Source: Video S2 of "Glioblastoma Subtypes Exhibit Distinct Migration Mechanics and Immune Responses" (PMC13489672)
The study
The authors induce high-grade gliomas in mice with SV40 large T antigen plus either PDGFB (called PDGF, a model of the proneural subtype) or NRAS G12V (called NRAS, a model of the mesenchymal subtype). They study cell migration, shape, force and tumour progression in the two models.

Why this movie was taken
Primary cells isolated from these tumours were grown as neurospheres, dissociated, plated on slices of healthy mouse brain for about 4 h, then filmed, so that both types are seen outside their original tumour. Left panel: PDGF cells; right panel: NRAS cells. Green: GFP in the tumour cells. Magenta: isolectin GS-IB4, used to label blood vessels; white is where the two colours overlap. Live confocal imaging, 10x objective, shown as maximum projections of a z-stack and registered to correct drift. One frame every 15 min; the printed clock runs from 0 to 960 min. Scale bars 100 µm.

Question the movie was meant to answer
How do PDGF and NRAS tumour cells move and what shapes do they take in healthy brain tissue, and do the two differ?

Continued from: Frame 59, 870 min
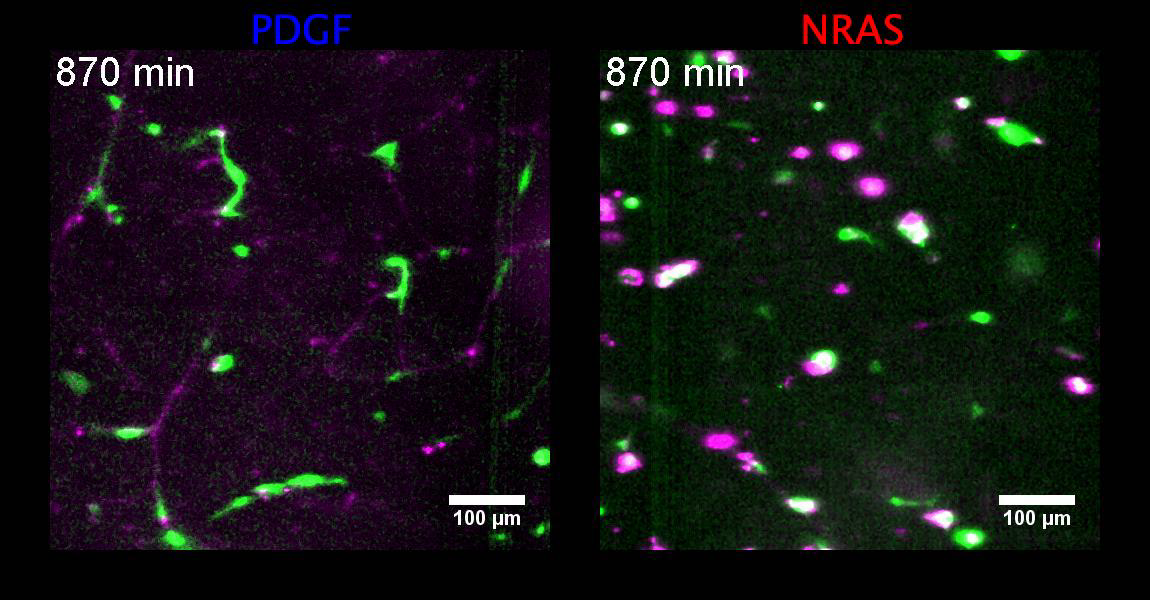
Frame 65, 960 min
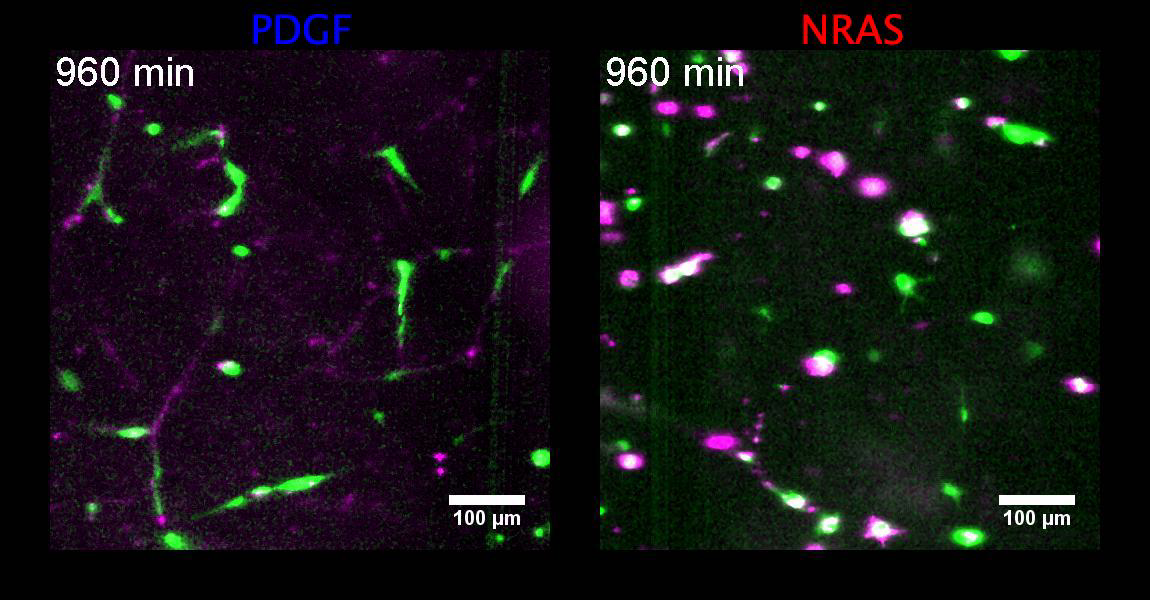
Over this last interval the NRAS cells travel farthest, while PDGF cells mostly lengthen, so the subtype difference is one of frequency, not ability. One NRAS cell passes a large double-positive body: it redirects its process by 900 min, its rounded body follows fairly steadily for about 100 µm in total, and it ends with several short processes, probably sampling a new direction. Another creeps toward the tip of its long process, then its body jumps about 35 µm between 915 and 930 min and becomes compact, fitting saltatory actomyosin-driven transport. The adjacent double-positive body moves away, and the teardrop cell stays put.

The hooked PDGF cell pushes the process it had begun further down the capillary and straightens into a roughly 110 µm spindle; a triangular cell also becomes a spindle.

Across 16 h the clearer contrast is shape: PDGF cells are typically nearly twice as long as wide, NRAS cells about one and a half times. PDGF cells also travel somewhat more often, on and off vessels: about two-thirds of those followed for 5 h or more range over 40 µm, against about half of NRAS cells. One field each, with far more isolectin-positive bodies in the NRAS slice, cannot attribute this to genotype alone.

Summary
Glioblastoma cells seeded on healthy brain attach, polarise and then migrate, often by probing with a process, anchoring it and pulling the body after it, probably by actomyosin contraction. At 0 min many cells of both types were rounded, though some PDGF cells already lay as spindles on capillaries. NRAS cells polarised and moved first: by 90 min one slid about 50 µm along a large vessel. The broad NRAS cell forked and retracted branches but shifted its body about 120 µm by 420 min, and another NRAS cell crawled about 130 µm away from the large vessel between 210 and 495 min.

PDGF cells were clearly translocating by 225–420 min. One moved about 50 µm down a capillary and later climbed back; others jumped about 45–50 µm off the vessels (390–405 and 465–495 min). From about 500 to 750 min most NRAS cells stayed compact, held a spindle shape or remained tethered near isolectin-positive bodies, while some PDGF cells kept stretching, pausing and moving. After 750 min some NRAS cells travelled again, one about 100 µm in the same two-step way and about 100 µm more by the end. Mobile isolectin-positive bodies, probably microglia or macrophages, repeatedly contacted NRAS cells.

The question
The movie answers this partly. Shape differs most clearly: PDGF cells are more often long spindles (typical length-to-width ratio nearly 2), NRAS cells more often compact or broad (about 1.5). Motility differs less. Hourly movement was similar up to about 360 min, higher in PDGF cells at about 360–600 min, and higher in NRAS cells at the end. Over the whole movie about two-thirds of PDGF cells followed for 5 h or more ranged over 40 µm, against about half of NRAS cells. Both types moved along vessels and through parenchyma, and both could be slender or rounded. The difference is therefore one of frequency. One field per type, few cells, projected depth, small GFP-positive bodies that may be debris and unequal numbers of isolectin-positive bodies leave its size, and its cause in genotype, unsettled.

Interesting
1. Isolectin- and GFP-positive bodies travel up to about 110 µm in 2 h, often faster than tumour cells, and meet NRAS cells. They may be phagocytes carrying tumour material, perhaps affecting NRAS motility. Confidence is moderate for phagocytes, low for any effect. Test with IBA1 staining, z-resolved imaging and microglial depletion.

2. One PDGF cell descends a capillary, climbs back and turns through the junction (360–750 min), and an NRAS cell slides along a large vessel (0–90 min). Vessels may supply adhesion and a path without setting direction, for both types. Confidence is good for these cells, low in general. Test by 3D tracking relative to vessels, with integrin blockade.

3. PDGF cells (390–405 min) and NRAS cells (the broad cell at 255–285, others at 825–855 and 915–930 min) shift their bodies rapidly after long anchorage, suggesting a shared motor cycle whose frequency differs between types, perhaps through adhesion release. A crawling NRAS cell that advanced steadily (210–495 min) shows it is not their only mode. Confidence is moderate for the pattern, low for the cause. Test with nuclear and myosin reporters at 1–2 min intervals, plus blebbistatin.

